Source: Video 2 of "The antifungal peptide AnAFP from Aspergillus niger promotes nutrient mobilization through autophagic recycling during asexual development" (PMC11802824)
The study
The authors use a doxycycline-switchable (Tet-on) promoter to turn the gene for AnAFP off or on in the fungus that makes it, and test what the peptide does inside its own producer.

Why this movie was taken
To follow where AnAFP is in living hyphae. Strain STS19.3 expresses AnAFP fused to eGFP under Tet-on. Hyphae grew for 16 h at 30°C in minimal medium with glucose, then the medium was changed to one without a carbon source; the matching figure used 20 µg/mL doxycycline. Green is AnAFP::eGFP (confocal, focus-stacked); grey is bright field. Imaging was hourly with a 20x objective; the on-screen text says 24–72 h after carbon depletion. In the first and last usable frames, a large field is on the left and a smaller one in the middle; white boxes mark areas labelled Panels A, B and C. The text says Figure 4, but the published match appears to be Figure 5. No clock or scale bar is visible in these frames.

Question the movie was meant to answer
Where and when does the AnAFP::eGFP signal appear during carbon starvation, and do the hyphae carrying it change over time?

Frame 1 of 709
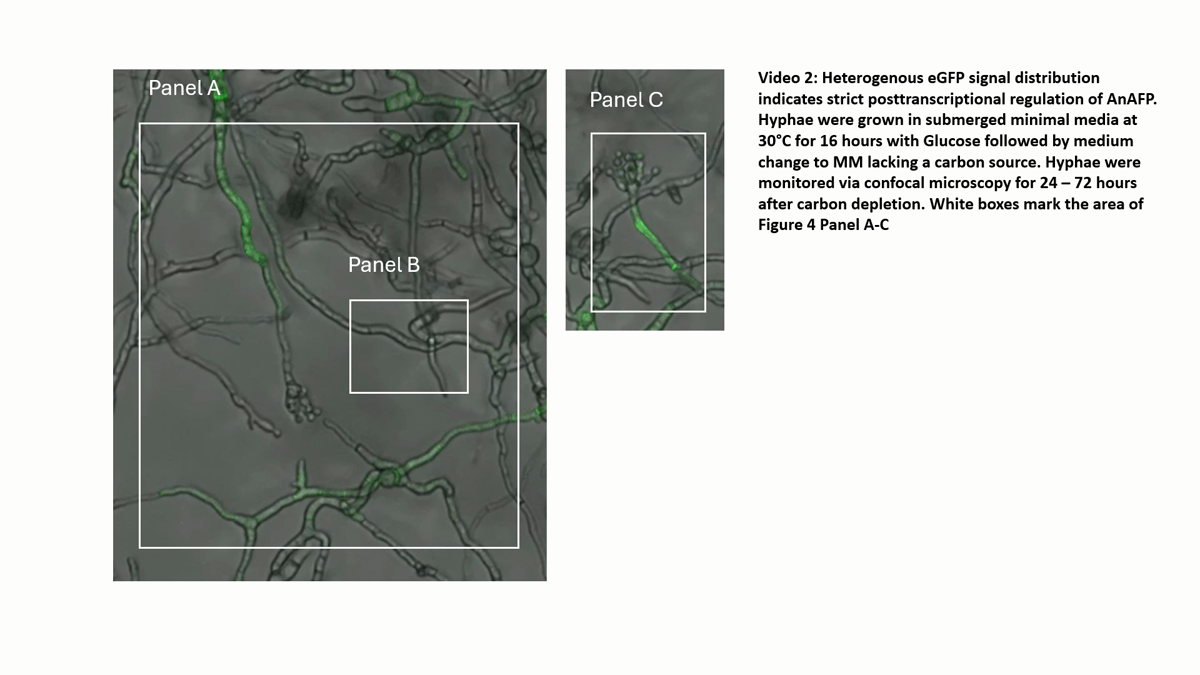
The system is a starving mycelium of Aspergillus niger, a network of tubular hyphae divided by septa whose pores can let neighbouring compartments share cytoplasm or be plugged to isolate them. When carbon runs out, this fungus is known to recycle older compartments by autophagy, leaving some empty, and to spend the salvaged nutrients on thin secondary growth and spore-bearing structures. AnAFP is a small, cysteine-rich, normally secreted peptide whose native gene is switched on during starvation. Here Tet-on drives its eGFP fusion instead, so the movie asks whether carriers differ in fate from their neighbours.

The mycelium is already heterogeneous. AnAFP::eGFP fills a long stretch of one hypha strongly, then fades toward a tip bearing a cluster of small rounded cells, probably a reduced conidiophore. A similar cluster in Panel C sits on a strongly labelled stalk. Branches radiating from a swollen cell, probably the original spore, carry moderate signal, while many hyphae, including those in Panel B, show almost none. A shared inducible promoter makes such patchiness notable. Control after transcription, the authors' reading, could explain it, but so could uneven induction, compartment death, secretion, or eGFP quenching in acidic vacuoles. One frame cannot separate these.

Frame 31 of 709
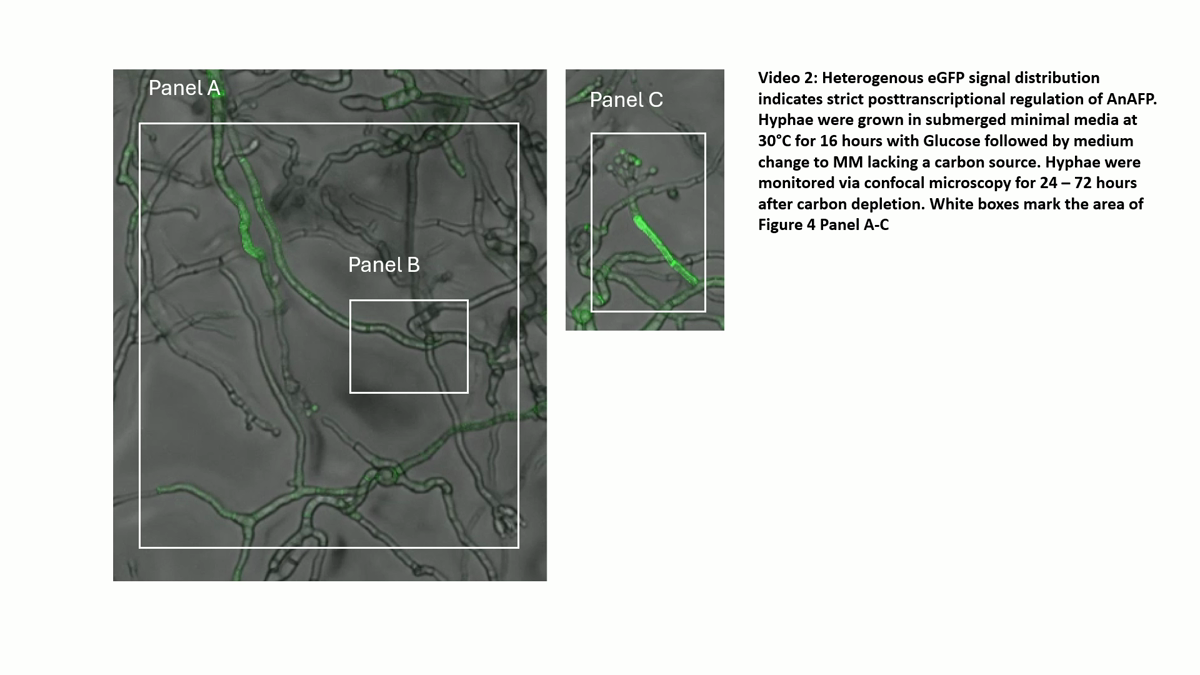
The starving mycelium is still growing while AnAFP::eGFP becomes more unevenly shared. A thin hypha leaving Panel B lengthens well past the box, carries almost no signal, and ends in a small cluster of cells resembling a reduced conidiophore. In Panel A, a second unlabelled hypha rises from a stub on a branch near the swollen cell and passes the reproductive head. With no carbon supplied, recycled or stored material probably pays for this growth; in carbon-starved A. niger, thin hyphae are known to grow at the expense of dying compartments (PMC3527191).

The long hypha entering Panel B was nearly dark and now carries moderate signal along many compartments. Low signal at the start was therefore not a fixed state; late synthesis, inflow through open septal pores or reduced turnover could each raise it.

In Panel C, the stalk compartment brightens to a sharp upper border while the neck above it looks pale. A plugged septum would explain this, though no plug is resolved. Individual cells in the head light up too, some but not others, so the head is not uniformly supplied. The cluster in Panel A loses its compact form as the second hypha passes, leaving a few labelled cells, perhaps through displacement or shedding. None of this yet shows that AnAFP causes emptying.

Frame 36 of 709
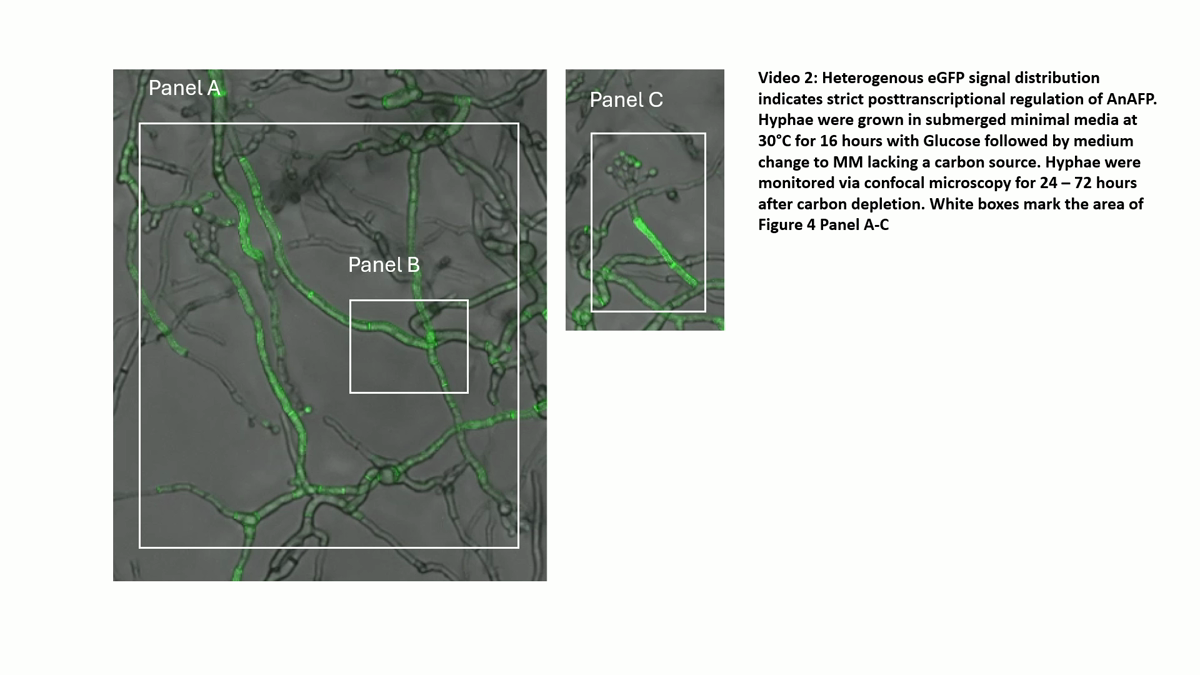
Reproductive hyphae that were growing almost without signal now fill with AnAFP::eGFP, so signal follows development here rather than preceding it. The dark hypha beside the strongly labelled one in Panel A first puts out short fingers at its end. These become a cluster of small rounded cells, resembling a reduced conidiophore, and by then the stalk is labelled along its length. The hypha crossing Panel B, which had already extended and formed its own cluster, lights up too. Low signal therefore did not mean dead cells. Delayed translation or slower turnover would fit, but so would late promoter activity or inflow from connected compartments.

Narrow bright bands cross several hyphae, probably at septa. In other Aspergillus species proteins can be secreted there, so AnAFP may be gathering at these sites. At the left of Panel A, a newly labelled stretch stops abruptly against a pale one, suggesting a closed septum. A branch from the swollen cell dims meanwhile, while Panel C's stalk hardly changes.

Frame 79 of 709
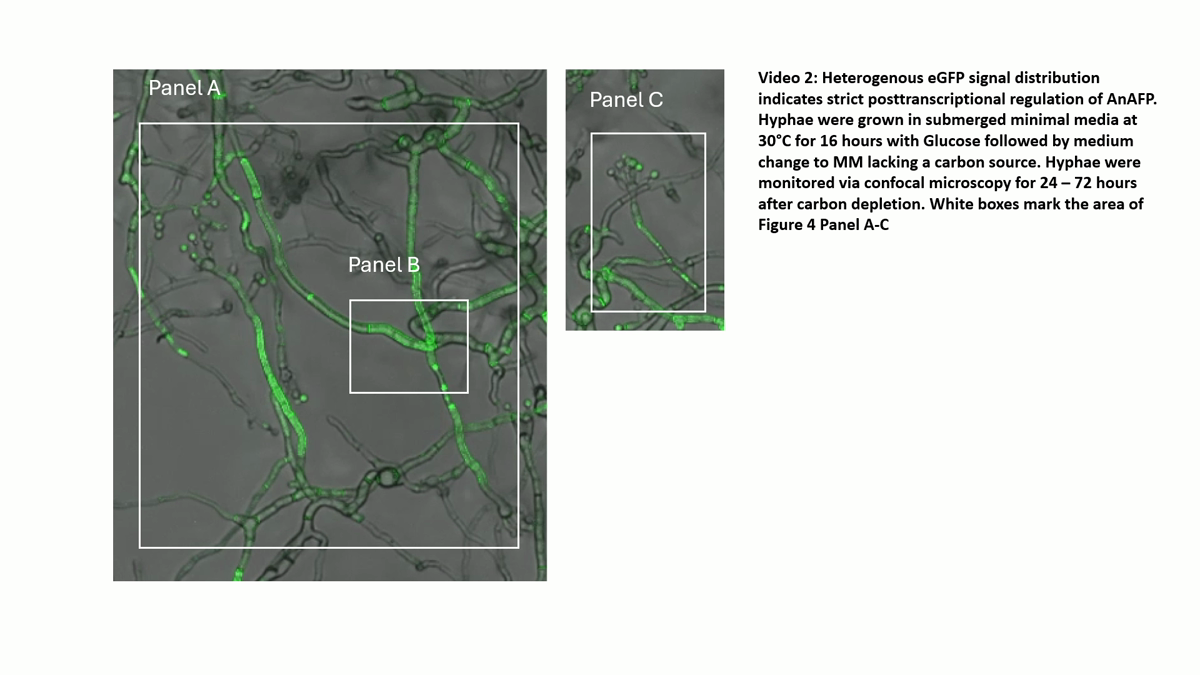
Individual compartments now lose AnAFP::eGFP on their own schedules, and most condense first. In Panel C, the upper part of the stalk thins to a weak strand while the compartment at its base turns intense; in the next image both hold one narrow, very bright thread. Between two later images that thread drops to about a third of its label, leaving a thin stalk with faint spots. In Panel A, the sinuous hypha's broad label becomes an intense narrow thread between two successive images, then shortens and fades. Its continuation toward the original head and the late-labelled hypha at the left of the panel break into beads in that same image. The thin hypha below Panel B has just become beaded.

Diffuse label collapsing into threads or beads suggests cytoplasm shrinking inside a persisting wall, so part of the brightening may be concentration rather than new synthesis. The refilled upper stalk in Panel C may also hold cytoplasm pushed up from its base. The abrupt loss there fits membrane failure, though rapid proteolysis or acid quenching could also darken eGFP.

The reproductive hypha in Panel A keeps a bright, sharply ended lower stretch while its base and the branches around the swollen cell dim, which supports compartment isolation. The compartment in Panel B stays broadly labelled, so strong signal does not mean immediate loss, and a causal role for AnAFP remains untested.

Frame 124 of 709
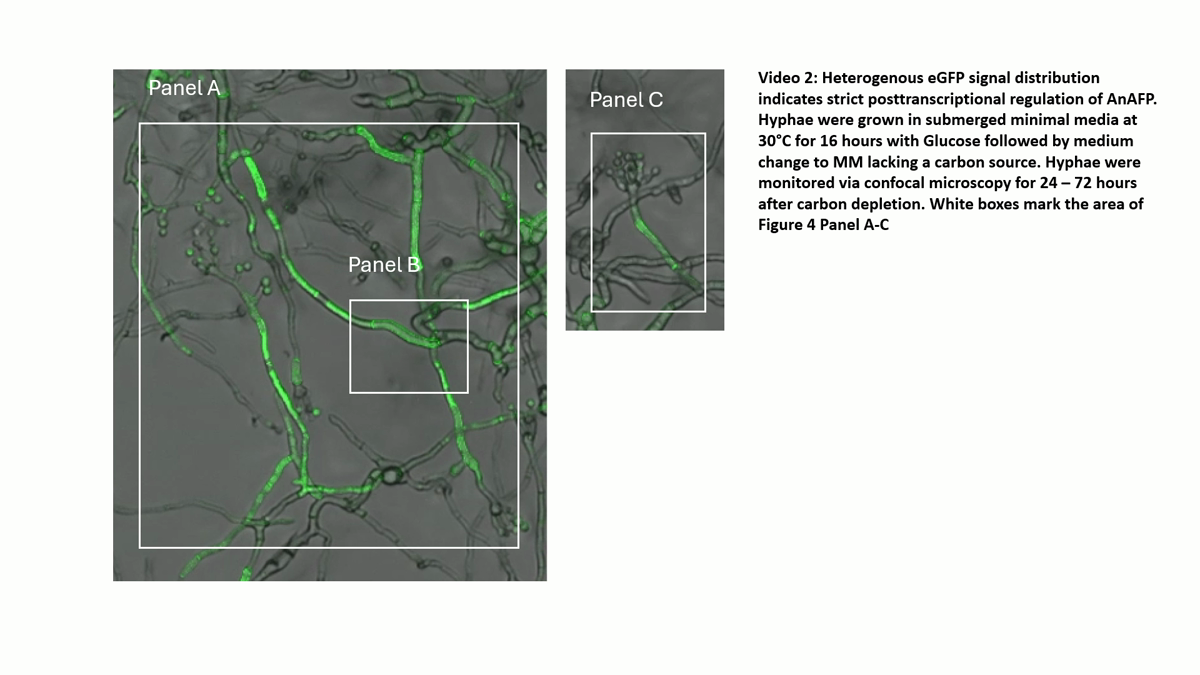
The mycelium now empties and condenses some compartments while others gain AnAFP::eGFP. In Panel C, the neck just beneath the head, pale until now, fills with label and bulges at the old septal border, while the stalk below it stays a faint, beaded strand. The short neck beneath the original head in Panel A fills too, between sharp ends. These necks probably stay alive after the stalk behind them fails, and gain label by late synthesis or by taking up cytoplasm from neighbours. A living neighbour growing into the empty wall could look similar, as thin hyphae do in carbon-starved A. niger (PMC3527191); no inner wall is resolved. The broad, bright Panel C stalk in the last images is not recovery: the head, hyphae and focus all return to their first state with it, so that field's recording has restarted.

The long hypha entering Panel B breaks into bright plugs and gaps, then partly refills as a narrower thread, while its compartment inside the box stays broad. The reproductive hypha in Panel A turns grainy one image later, narrows, and its base and parent branch brighten, suggesting cytoplasmic shrinkage and possibly transfer. The vertical hypha beads and then goes dark only in its stretch through Panel B, leaving a sharp border above. Soon afterwards the gap in the thin hypha below the box fills with a narrow strand.

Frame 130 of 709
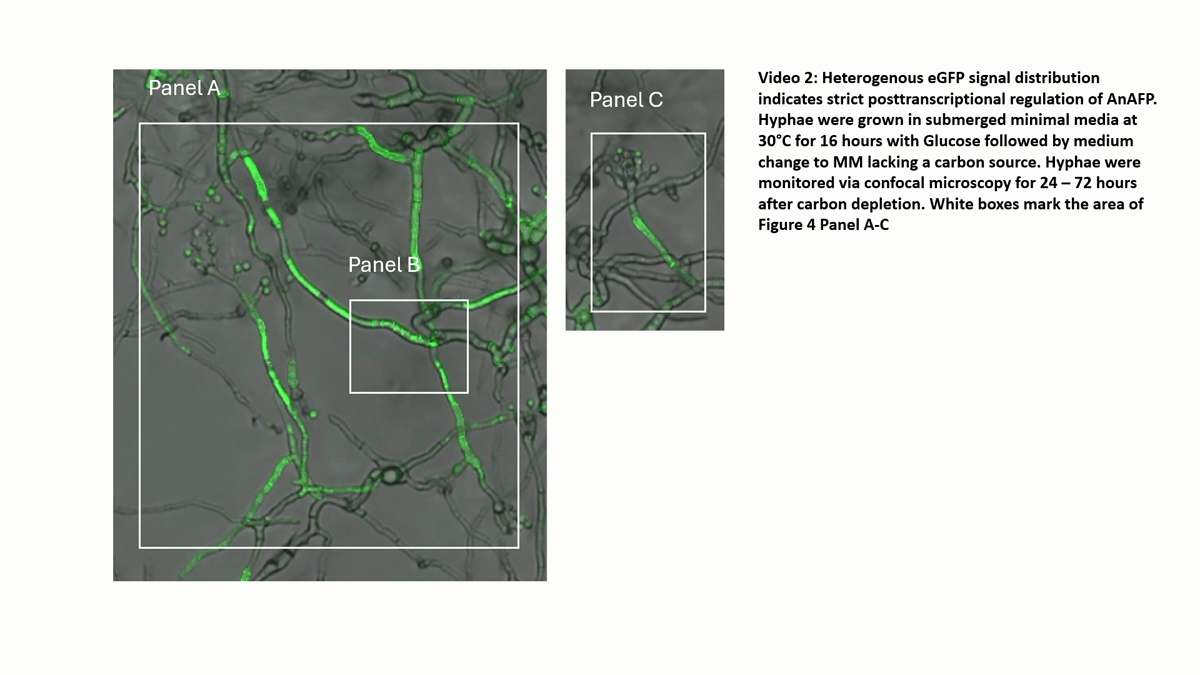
The hyphal compartment in Panel B now collapses, after staying full while the rest of its hypha had already narrowed. Between two successive images, its broad AnAFP::eGFP becomes a thinner, brighter, grainy strand, and the hypha itself looks slimmer. The labelled area shrinks by about 14% while the compartment's total signal stays within a few percent. That favours loss of turgor and water, with the cytoplasm shrinking and packing the fusion protein, over a burst of new synthesis or leakage at this moment. The bright grains could be protein trapped between swelling vacuoles, or clumps in dying cytoplasm; the frames cannot distinguish these.

The still-labelled upper part of the vertical hypha and the hypha leaving below the box barely change, so the collapse is confined to one compartment, as a closed septum would allow. This compartment carried label for a long time before failing, which shows sequence but not that AnAFP caused it.

The late-filled neck beneath the original head in Panel A turns slightly grainier but keeps its label. Panel C adds nothing about late starvation here, because it is already replaying its opening images.

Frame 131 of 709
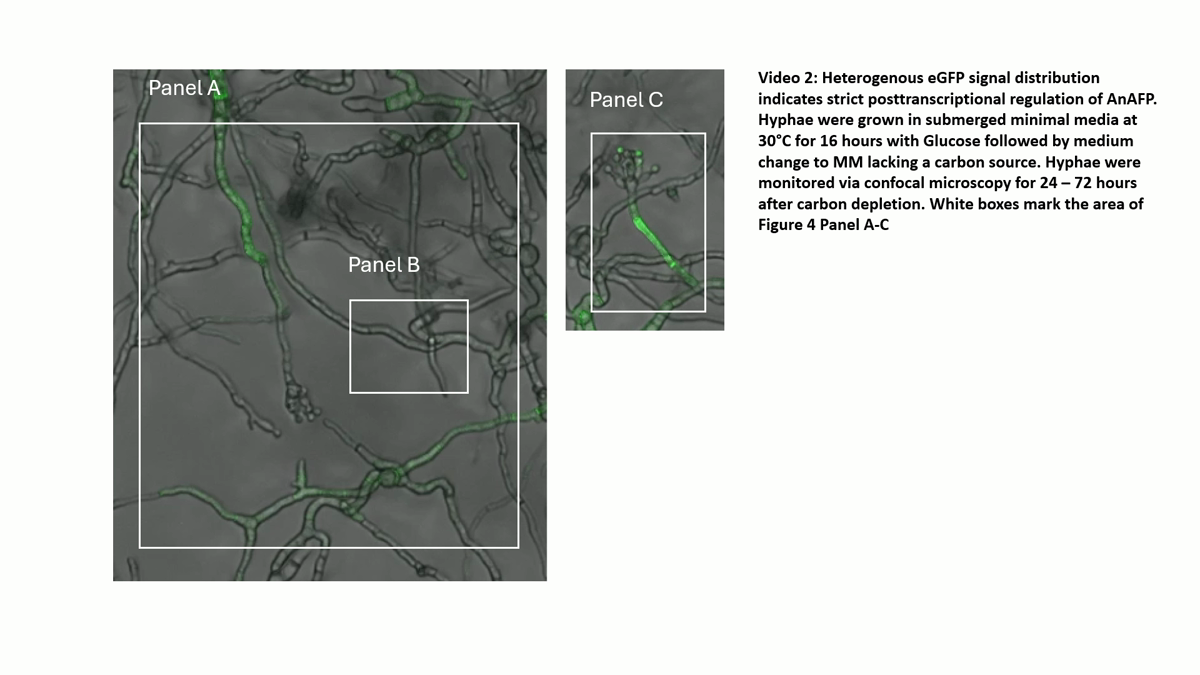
The mycelium has not reversed its development; the recording of the large field has restarted. Within one frame the long thin hypha below Panel B is a short, unlabelled stub again, the compact reproductive head in Panel A is back, and the hyphae crossing Panel B regain full width while losing their AnAFP::eGFP. Walled hyphae do not retract and rebuild like this, and the large field matches the first frame. Panel C restarted two images earlier, so its full, bright stalk belongs to its own opening images and is not another recovery. Any further pass is not an independent repeat.

The jump does set the end of the time course beside its beginning. The first strong carrier in Panel A finishes mostly dark, with a short late-labelled neck beneath its head, while initially dim hyphae finish labelled but often narrowed or broken up. Accumulation and loss have thus passed through the mycelium in turn, compartment by compartment. That order does not show whether AnAFP drives the emptying or accompanies it.

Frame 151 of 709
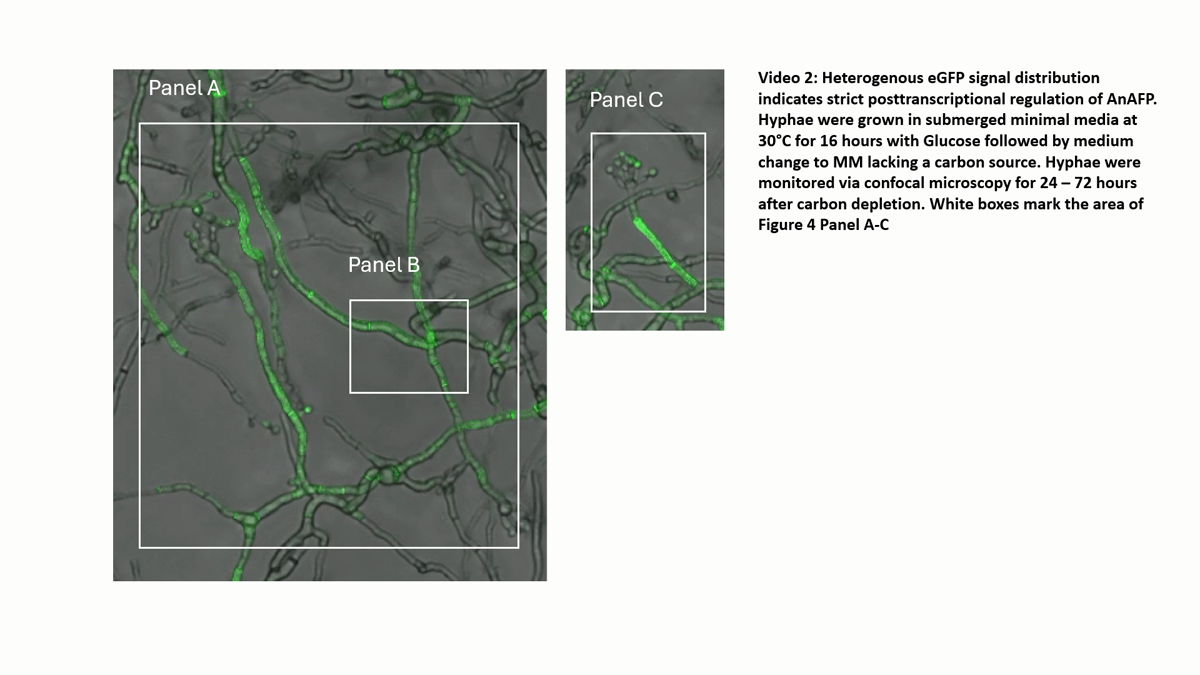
The recording is replaying the same first hours, so this is not an independent repeat, but it shows where one late carrier comes from. The reproductive hypha in Panel A starts as a short stub on a branch near the swollen cell. It elongates over several images almost without AnAFP::eGFP although its parent branch is moderately labelled, then forms finger-like cells at its tip. As it grows past the compact head in Panel A, that head breaks up, making displacement more likely than I had allowed, though shedding remains possible.

Label then fills this hypha and the vertical one through Panel B between two successive images, whereas the long hypha entering Panel B brightens more gradually. The new hypha ends up brighter than its parent branch, so passive inflow from it alone is unlikely; local synthesis probably contributes, perhaps triggered as growth gives way to spore formation. In Panel C, which runs two images ahead on screen, the stalk, its base and several hyphae beneath it also gain label in one step, at the same position in the series. The swollen cell and some branches do not, so this is not a uniform brightness shift; a cue shared across the mycelium, or a longer gap between these two images, would fit.

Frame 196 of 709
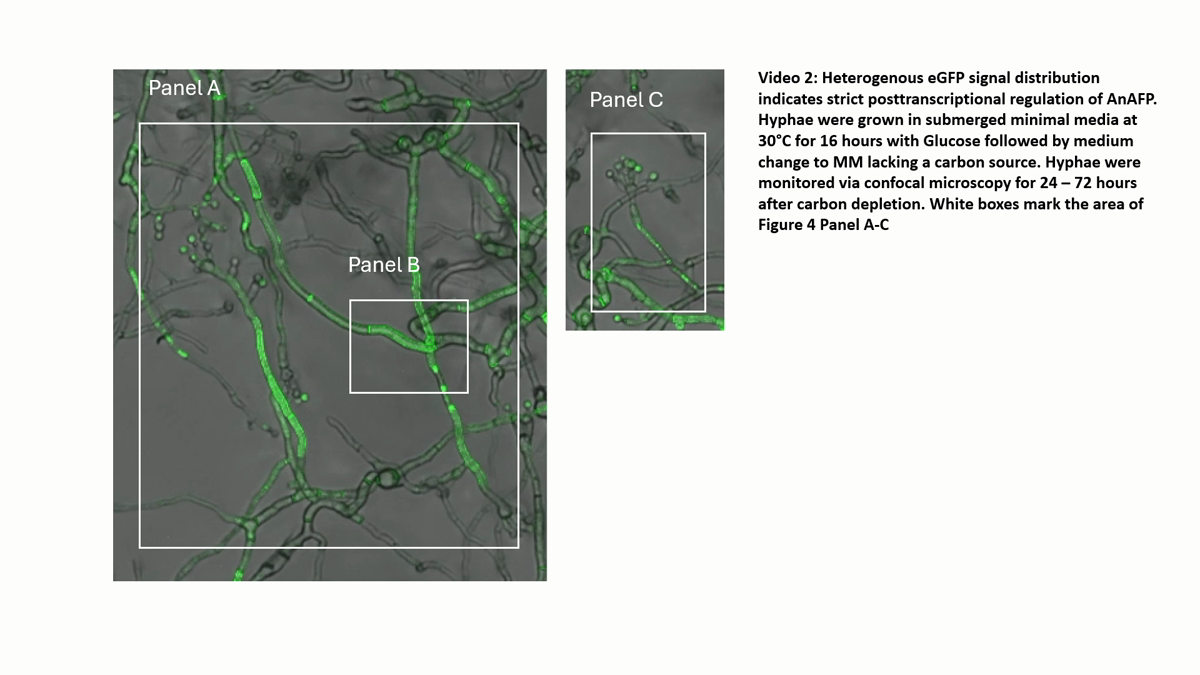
The same recorded hours replay, so this adds order rather than a second example: failure starts in separate compartments and is staggered. The sinuous hypha in Panel A condenses first. Its broad AnAFP::eGFP narrows to an intensely bright thread between two successive images, then shortens, while its continuation toward the old head and the late-labelled hypha at the left of the panel turn beaded. On screen the Panel C stalk becomes a bright thread almost together with it, but Panel C is shown two images ahead. If the two fields were imaged together, as their shared background flicker suggests, the stalk begins to thin one image after the sinuous hypha and goes almost dark four images after it. The hypha below Panel B breaks into beads near the end.

The reproductive hypha in Panel A keeps its even label but acquires a sharp lower border just above its base, which dims, as does its parent branch. A newly closed septum probably isolates the two, though no plug is resolved. The upper end of the long hypha entering Panel B also brightens to a sharp border, while its stretch inside the box stays full. Condensation before loss fits shrinking cytoplasm, but AnAFP as its cause remains untested.

